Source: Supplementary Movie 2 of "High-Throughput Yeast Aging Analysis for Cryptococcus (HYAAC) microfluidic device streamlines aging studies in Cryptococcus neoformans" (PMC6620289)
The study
The authors build a chip, HYAAC, that holds single C. neoformans cells in small buckets under continuously flowing medium, and use it to follow individual cells by time-lapse microscopy as they age. This yeast divides by asymmetric budding, and its cells enlarge with age.

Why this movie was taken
It is part of the basic description of the bucket design. One bucket holding one cell is filmed in transmitted light, with no fluorescent marker. The two dark-outlined shapes are the bucket walls, two modified triangles facing each other; the bucket is designed to be 9 µm wide at its top and 3 µm at its bottom outlet. Images in the study were taken with a 40x objective every 5 or 20 min; which interval applies here is not stated. Cells are kept at 37 °C, with medium pumped at 10-15 µL per min. Strain and medium are not given for this movie. No clock or scale bar.

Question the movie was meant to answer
How do a trapped cell and any buds it forms behave in the bucket over time under constant flow?

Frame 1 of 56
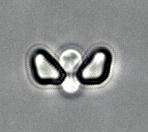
A single *Cryptococcus neoformans* cell sits in the bucket, held by medium that presumably enters at the wide mouth and leaves through the narrow outlet. This yeast divides by budding: the mother polarises growth to one site, secretory vesicles deliver membrane and wall material there, and the bud enlarges, receives a nucleus and is cut off by a septum. The mother keeps her own wall and ages with each division, so following her requires that daughters leave while she stays. The movie tests whether the outlet and flow achieve this.

The mother already appears to be late in a budding cycle. Her rounded body rests on the converging walls and tapers toward the outlet, and a second round body, roughly four-fifths her width, sits just beyond it. This is most likely a large bud that grew through the gap: it lies downstream, where a free cell should be swept away, and it lines up with her tapered end. The outlet hides the neck, so I cannot tell whether the septum has closed, and a separated daughter or stray cell lodged there remains possible. The darker patches inside the mother may be vacuoles or other organelles, but without a marker they cannot be identified. Her replicative age is unknown.

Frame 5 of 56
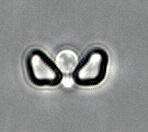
The mother completes one division, sheds the daughter and starts another bud while staying in the bucket. The large bud enlarges only slightly over the first two intervals, then is gone by frame 4. The septum has probably closed and wall enzymes loosened the junction until drag from the flow carried the daughter off, though neither step is visible. Her departure makes a bud more likely than a lodged stray cell.

One frame later a much smaller body, about half the mother's width, protrudes through the outlet. It is too small to be the old daughter, so most likely the mother has repolarised secretion toward nearly the same place. *C. neoformans* is reported to reuse bud sites, which would fit, but the walls hide the exact origin. Such rapid appearance suggests 20-minute rather than 5-minute sampling, and the faint material already in the gap at frame 4 may be the emerging bud. The mother's own size barely changes, as expected when growth goes into the bud.

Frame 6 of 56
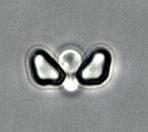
The mother is putting her growth into the new bud, which widens from about half to roughly two-thirds of her own width in one interval. If it is near spherical, its volume has about doubled, while her own outline hardly changes. That steady enlargement in place supports the earlier reading of a growing bud over a stray cell lodged in the outlet. It also stays put in the flow, so it is probably still joined to her by a neck within the gap. Its rounded front suggests that wall and membrane are now being added over much of the bud surface, supplied by secretory vesicles from the mother, though neither the vesicles nor the neck can be seen.

Inside the mother, a darker region becomes more distinct on the side away from the bud. It could be a vacuole enlarging or shifting, but a small rotation or focus change would look similar. Nothing here shows whether the nucleus has divided.

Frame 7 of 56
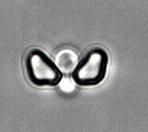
The bud keeps growing downstream of the outlet while the mother stays the same size, so she is still directing most new wall and membrane into it. It reaches a little further from the outlet and widens only slightly, to about three-quarters of her width, which is roughly a fifth more volume if near spherical. That is far less than the doubling in the previous interval, so growth may be slowing as the bud nears full size, but this is one step and its upper part is hidden by the walls. It holds its place in the flow, so it is probably still attached, and nothing indicates septation yet.

Inside the mother, the dark region no longer sits on the side away from the bud; it is more diffuse and darkest to one side of her centre. This weakens my earlier suggestion of a steadily enlarging vacuole. Vacuoles or other organelles may be rearranging as contents move into the bud, but slight cell rotation or a focus change could explain it equally well.

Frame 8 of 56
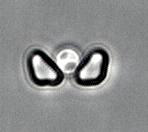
The mother has released a second daughter and remains in the bucket. The bud was about three-quarters of her width one frame ago and is now gone from the outlet, with no bud visible elsewhere around her. Most likely the septum had closed and the neck wall was loosened enough for the flow to pull the daughter free, so my earlier remark that nothing indicated septation probably missed a division nearly complete inside the hidden gap. Flow tearing off an unfinished bud is less likely, since the mother looks intact and round.

The two losses are about four intervals apart. That is roughly 80 minutes at 20-minute sampling, plausible for this yeast, whereas 20 minutes at 5-minute sampling would be implausibly fast.

Inside the mother, two distinct dark regions replace the diffuse one. These may be vacuoles reorganising after division, but rotation or refocusing once the bud stopped anchoring her could also reveal them. The faint material in the gap is too weak to call a new bud.

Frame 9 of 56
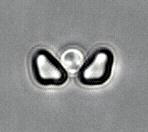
The mother is between visible buds. She stays seated with her width unchanged, and no daughter body protrudes past the outlet. After the first daughter left, a bud about half her width had appeared by the next frame; this time one interval has passed without one. She may be spending longer in the unbudded phase, rebuilding polarity and committing to a new cycle, or the second daughter may simply have left earlier in her cycle relative to the next bud. A faint pale band now lies in the gap against her outlet-facing side. It could be an emerging bud, but it is no stronger than the optical fringes there, so only later growth would settle it.

Both dark regions inside her persist in roughly the same places, which suggests real compartments, possibly vacuoles. The one toward the bucket mouth looks larger and the one near the outlet fainter, through organelle remodelling or a slight change in focus or orientation.

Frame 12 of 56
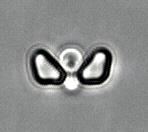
The mother has begun a third budding cycle and is again sending her growth through the outlet. A bud about half her width appears at frame 10, reaches about 0.6 of it by frame 11, and widens only a little more by frame 12, while her own width stays the same. The faint band in the gap at frame 9 was therefore probably this bud emerging.

Visible buds first appear at frames 5 and 10, so one full cycle takes about five intervals, or roughly 100 minutes if sampling is every 20 minutes. The third bud at the outlet strengthens the case for reuse of one bud site, probably helped by the walls and flow keeping the mother oriented. The neck is still hidden, so this remains an inference.

Inside her, the two dark regions give way to one, which by frame 12 stretches toward the bud. A vacuole may be reshaping or extending bud-ward, but rotation or focus could also explain it.

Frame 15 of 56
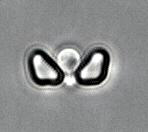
The mother releases a third daughter and starts a fourth bud, still in the bucket and with her width unchanged. The bud is gone by frame 13. Material fills the gap against her tapered end at frame 14, and by frame 15 a body about half her width protrudes from the outlet. This repeats the loss, gap signal and protrusion of frames 8 to 10, supporting the reading of that signal as an emerging bud.

Visible buds now appear at frames 5, 10 and 15, so her cycle is steady at about five intervals. Repeated emergence at the outlet fits reuse of one site, though the neck remains hidden.

The third daughter was last seen at about 0.6 of her mother's width, smaller than the earlier two. She may have grown further before leaving unseen, or the flow may have detached her sooner.

Inside the mother, the dark region shifts to one side after the loss, then to the other. Rotation once the bud stopped anchoring her, or vacuole remodelling, could explain this.

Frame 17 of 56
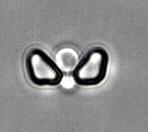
The mother is enlarging her fourth bud, still without growing visibly herself. The bud widens from about half her width to a little over 0.6 in two steps and extends further past the outlet, roughly doubling in volume if it is near spherical. It stays in place against the flow, so it is probably still attached, with her secretory pathway supplying its new membrane and wall. Its size two intervals after appearing is close to the third bud's and smaller than the second's, so buds at this stage vary in size or in how much the walls hide.

The mother's outlet-facing end looks less tapered by frame 17, and a pale strip flanked by dark marks separates her from the bud. This could be the neck, but wall fringes overlap it, so it does not show whether a septum has formed.

Her dark region becomes compact and central, then broad and paler. A vacuole may be changing shape, but these quick reversals also fit rotation or focus changes.

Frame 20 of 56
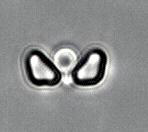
The mother releases her fourth daughter and starts a fifth bud, remaining seated with no visible change in width. The daughter, last seen at a little over 0.6 of her width, is gone by frame 18. Material appears at the mother's outlet-facing tip at frame 19, and by frame 20 a body nearly half her width protrudes. Visible buds now appear at frames 5, 10, 15 and 20, so the cycle shows no sign of slowing.

The new growth extends stepwise from her tapered end, and at frame 20 a pale bridge seems to join the two. This favours a bud polarised from that pole over a lodged cell, and fits reuse of one site, although wall fringes still obscure the neck. Each of the four daughters was smaller than the one before when last seen, falling from over four-fifths of her width to a little over 0.6. She may be putting less material into each bud, or septating earlier in its growth; earlier detachment by flow, or walls hiding more of the later buds, would look similar.

Her dark regions rearrange after the loss, then become one compact area as the bud emerges, through vacuole remodelling or rotation.

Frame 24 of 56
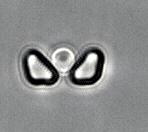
The mother loses her fifth daughter and starts a sixth bud, with no visible change in her own width. The daughter widens to a little under 0.6 of her width at frame 21 and is gone by frame 22, having been visible past the outlet for only two frames rather than three like the previous three buds. The gap then stays empty until a small pale extension appears at the mother's tapered tip at frame 24.

Similar gap signals appeared at frames 9, 14 and 19, so new growth still begins every five intervals even though this daughter left early. Her budding rhythm therefore seems set by her own cell cycle, not by when the daughter leaves. Septation may have finished sooner, or the flow may have pulled off a weakly joined daughter; the hidden neck cannot distinguish these.

Her dark region lies to one side while she is unbudded, then opposite the new growth at frame 24, through rotation or vacuole rearrangement.

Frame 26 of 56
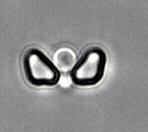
The mother is now enlarging her sixth bud through the outlet, with no visible growth of her own within these two intervals. The pale tip extension at frame 24 becomes a body about half her width at frame 25 and nearly 0.6 of it at frame 26, perhaps three-quarters more volume if it is near spherical. The tip extension was therefore the bud emerging, and its quick expansion suggests that most new membrane and wall is being delivered there.

This bud passes the outlet five intervals after the last, on schedule despite the fifth daughter's early loss, which strengthens the case that the mother's own cell cycle sets the rhythm. Compared with the same budding stage at frame 5, she now reaches closer to the bucket mouth by 7-8% of her diameter and is slightly wider, while her outlet-facing end has moved little. She is therefore probably enlarging by a small amount each cycle and riding up the converging walls, as expected in a species that enlarges with age, although a gradual change in how she seats could contribute.

Dark marks now separate her rounded tip from the bud, at the likely neck, but wall fringes prevent reading them as a septum. Her dark region becomes compact, then paler, again without a clear direction.

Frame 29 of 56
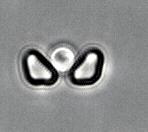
The mother sheds her sixth daughter and enters another unbudded phase, still seated and with no clear change in width. The bud barely enlarges to about 0.6 of her width at frame 27, then is gone by frame 28, most likely freed after septation and pulled away by the flow. It was visible past the outlet for three frames, as most earlier buds were, so the fifth daughter's early exit looks like variation in release rather than the start of a faster cycle.

At frame 29 her pointed end faces the outlet, but no distinct extension has formed. New growth was detectable at this point in previous cycles, so she may be slightly later this time, or a small bud may be hidden by the walls. One frame cannot show a slowing cycle.

Her broad dark interior contracts to the centre after the loss, then lies away from the outlet. Vacuoles may be rearranging, but her brighter, thicker rim also suggests that she tilted or changed height once the bud no longer anchored her.

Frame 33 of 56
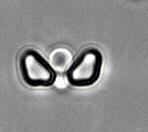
The mother starts her seventh bud and again puts her growth through the outlet, but about one interval later than before. The gap is still empty at frame 30. A body a little under half her width appears at frame 31, widens to nearly 0.6 at frame 32 and reaches just over 0.6 at frame 33, with the larger gain coming first. Her own width does not visibly change.

Earlier buds appeared every five intervals, whereas this one took six, so the delay suspected at frame 29 was real. A steady period slightly longer than five intervals would also produce an occasional six, but then this bud should have been nearly one interval larger when first seen. It is instead slightly smaller than its predecessors were, so she probably spent close to a whole extra interval unbudded before committing to this cycle. One long cycle is not yet evidence of age-related slowing.

Her body tapers toward the bud at frames 31 and 32, supporting a connection through the gap, then looks rounder and separated by a dark band at frame 33. That band lies near the likely neck but does not establish septation. Her interior changes from patchy to one compact dark region, through vacuole remodelling or rotation.

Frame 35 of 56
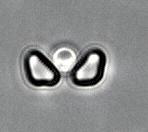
The mother has released her seventh daughter and is unbudded again, still seated with no clear change in width. The daughter, last seen at about 0.6 of her width, is gone by frame 34 after three frames past the outlet. This matches most earlier buds, so the late start of this cycle did not visibly change how long the bud stayed. Septation followed by removal in the flow remains the likeliest cause.

By frame 35 her tapered end points into the gap, but no extension is distinct from the wall fringes. She may still be rebuilding polarity before the next bud, or a very small bud may be hidden. A five-interval cycle would bring one past the outlet at frame 36.

Her dark region shrinks after the loss, then lies away from the outlet, leaving the outlet-facing half bright. A similar arrangement preceded the last bud, so a vacuole may be sitting opposite the bud site, but rotation after release could also recur each cycle.

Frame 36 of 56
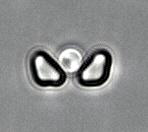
The mother is still unbudded and seated, and she has missed the five-interval schedule. Her seventh bud passed the outlet at frame 31, so an eighth was due at frame 36, but nothing protrudes and the gap holds only faint fringes. This makes a second successive cycle of at least six intervals. She may be taking longer to commit to budding, which could be an early sign of slowing. Two long cycles remain weak evidence, though, because a bud may be hidden between the walls and sampling is coarse.

Her outlet-facing end looks rounder than one frame ago, and her single dark region away from the outlet is replaced by a darker patch low on one side and a fainter one opposite. This weakens my suggestion that a vacuole sits opposite the bud site. Unanchored by a bud, she has probably rotated, although vacuole remodelling would look similar. If she did rotate, her next bud could emerge at a different angle. Her width has not visibly changed.

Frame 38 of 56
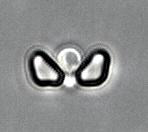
The mother has started her eighth bud, again through the outlet and without visibly widening. After the empty gap at frame 36, a body a little over 0.4 of her width fills the outlet at frame 37. It reaches about half her width at frame 38 and extends further downstream, so most new wall and membrane is probably going there.

The seventh bud appeared at frame 31, so this cycle took six intervals, like the one before it. The eighth bud is no larger when first seen than the seventh was, so the extra interval is probably a real delay and not an effect of coarse sampling. Two in a row after a run of fives suggest modest slowing, but they do not show ageing.

Her taper toward the outlet returns with the bud, so the different angle I raised at frame 36 did not occur. She may have turned back, or flow drag on a young bud may have swung that pole into the outlet. Her dark region becomes compact and central, then larger and off-centre, still consistent with a vacuole or a change in orientation.

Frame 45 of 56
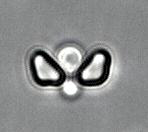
The mother releases her eighth daughter and grows a ninth bud, still seated and with no clear widening. The eighth bud enlarges from about half to over 0.6 of her width by frame 40 and, in that last interval, also shifts downstream as a whole, so its rear clears the gap. It is gone at frame 41, after four frames past the outlet. The shift is too large to be growth alone, so mother and daughter were probably already coming apart at frame 40, with septation done or nearly done, before the flow carried the daughter off. Her tapered tip already bears a faint pale extension at frame 41. The new bud passes the outlet at frame 42, is about half her width at frame 43 and reaches over 0.6 by frame 44.

The ninth bud arrives five intervals after the eighth, at the same size, so the longer rhythm did not persist. That weakens my suggestion of modest slowing; the two six-interval cycles look more like ordinary variation.

The ninth bud makes the same downstream move at frames 44 and 45, and the dark zone at the likely neck lengthens. A bud too wide for the gap may be squeezed out by its own growth, perhaps helped by drag on a weakening junction. At frame 45 it sits much as its predecessor did just before loss, so release may be near, but the septum remains unreadable.

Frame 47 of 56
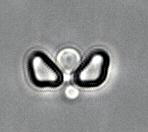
The mother appears to start a tenth bud before her ninth daughter has left, the first such overlap in this movie. The daughter moves further downstream at frame 46, leaving a clear gap of about 0.4 of the mother's width between her and the mother's tip, but stays near 0.6 of that width, so her growth has largely stopped. At frame 47 a new body, roughly 0.3 of the mother's width, fills the gap against her tapered tip, while the daughter sits no further out but is displaced to one side and looks dimmer, probably after a change in height.

This is most likely a new bud from nearly the same site, perhaps nudging the old daughter aside. The gap at frame 46 makes it probable that septation is complete and that the daughter is held only by residual wall or capsule material, or by weak adhesion, none of which is resolved. A bud growing back from the daughter is possible but less likely, because the body adjoins the mother's tip.

The release I expected after frame 45 did not come, yet new growth began about on schedule. The mother's cycle therefore seems able to restart without the daughter physically leaving.

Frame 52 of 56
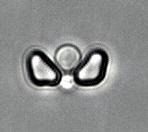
The mother enlarges her tenth bud and finally loses her ninth daughter. A pale bridge joins her tapered tip to the new bud at frames 48 and 49, which supports the earlier reading that it is hers. The daughter stays beside the outlet through frame 49, turns dim and dark-rimmed as she sits under the bud at frame 50, probably after shifting in height, and is gone at frame 51. Residual wall or capsule material most likely gave way to the flow. She was not driven further out as the bud grew, which weakens my suggestion that it was pushing her aside.

The bud widens from about 0.3 to 0.6 of the mother's width by frame 51, the size at which several earlier buds were last seen, then hardly changes. Most earlier buds left about four intervals after their first gap signal; this one remains after five, still filling the outlet and with no successor visible, so this cycle may be slower. From frame 50 the mother sits nearer the mouth and a little to one side: her outlet-facing end moves by about a tenth of her diameter, so her body has shifted, perhaps lifted by the bud wedged in the outlet. Her broader, darker rim appears with this shift while the walls look unchanged, so it probably reflects her own height or tilt and is not clear enlargement.

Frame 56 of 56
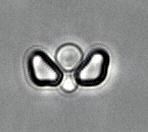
The mother's cycle has stalled or lengthened markedly: her tenth bud is still in place at the end, nine intervals after it first appeared in the gap. It stays at about 0.6 of her width, and its faint outer edge barely moves through frame 55, then becomes crisp at frame 56 at nearly the same downstream limit, probably through a change in height. It may therefore already be full size, but unlike the eighth and ninth daughters it has not moved downstream clear of the gap.

A pale bridge replaces the dark zone at her tip at frame 56. It could be the neck or an eleventh bud starting very late. Her ninth daughter's lingering did not stop the next bud, but that daughter lay outside the gap, whereas this bud fills it and may still occupy the bud site. Slowed cell-cycle progression, incomplete septation or a bud jammed in the outlet are all possible, but none is visible, and this does not establish ageing. Nine daughters have left while she stayed, although their release was not always prompt.

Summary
*C. neoformans* divides by polarised budding: the mother sends membrane and wall material to one site, a septum cuts off the daughter, and she starts again. Here flow and converging walls hold the mother while her buds grow through the outlet. Nine daughters left over 55 intervals (about 18 h if sampled every 20 min; about 4.6 h at 5 min). Elsewhere this yeast makes a daughter about every 1.3 h (PMC7957021), which favours 20 min. She was already budded at frame 1. New buds passed the outlet at frames 5, 10, 15, 20 and 25, a five-interval cycle, then at 31 and 37, and again after five at 42. The tenth appeared in the gap at frame 47 while the ninth daughter was still beside the outlet; that daughter was gone by frame 51, and the tenth remained at frame 56. The mother enlarged slowly. At the same budding stage at frames 5 and 42, her mouth-side edge had moved outward by about a tenth of her diameter and her width had grown by roughly 5%, with little movement of her outlet-facing end. From frame 50 her body shifted toward the mouth, both ends together, so her darker rim there is more likely a change in height or tilt than further growth.

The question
The mother stays in the bucket throughout, and her daughters are washed out through the outlet. For this one cell the movie answers clearly: compare frame 1 (budded), frame 9 (between visible buds), frame 24 (new growth at the tip), frame 36 (empty outlet) and frame 56 (bud again). Losses occur by frames 4, 8, 13, 18, 22, 28, 34, 41 and 51. Release is not always prompt: the ninth daughter lingers past the outlet from frame 42 to frame 50, and the tenth bud has not left. The answer is only partial on mechanism, because the walls hide the neck and septum, and on reliability across buckets, flow rates or a full lifespan.

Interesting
Every visible bud emerged toward the outlet. This yeast is reported to bud repeatedly from one region (PMC7957021), but flow and walls may also turn her budding pole downstream; another trapped cell filmed in this study rolls in its bucket. I am confident of the direction, much less of the cause. Bud scars would be a poor guide, since they heal in this species and the capsule hides them (PMC7824483). Marking septins, putting a lasting label on the mother's wall to report rotation, and reversing the flow would separate these.

New growth began on schedule after the fifth daughter left early, and again at frame 47 before the ninth had left, when that daughter already lay clear of the mother's tip. The mother's cycle therefore probably does not wait for physical release. I am moderately confident, since the neck is hidden. Septin and nuclear markers, with changes in flow rate, would test this.

Later buds were smaller than early ones at the same stage: one interval after passing the outlet, the second bud was about three-quarters of her width and the ninth about half. Daughters seen almost wholly outside the gap also fell from over four-fifths of her width (frame 3) to nearly two-thirds (frames 40 and 45). She may be slowing her investment in each bud, but her rise in the bucket hides more of the later buds and the first daughter's history is unknown, so confidence is low to moderate. Weighing daughters by volume from Z-stacks, over many mothers, would test it.

The tenth bud stayed for nine intervals with no clear growth at the end. This could mean delayed septation, cell-cycle slowing, early ageing, or simply a bud jammed in the outlet, and one cell makes confidence low. Z-stacks, wall and nuclear markers, and many mothers followed for longer would distinguish these.

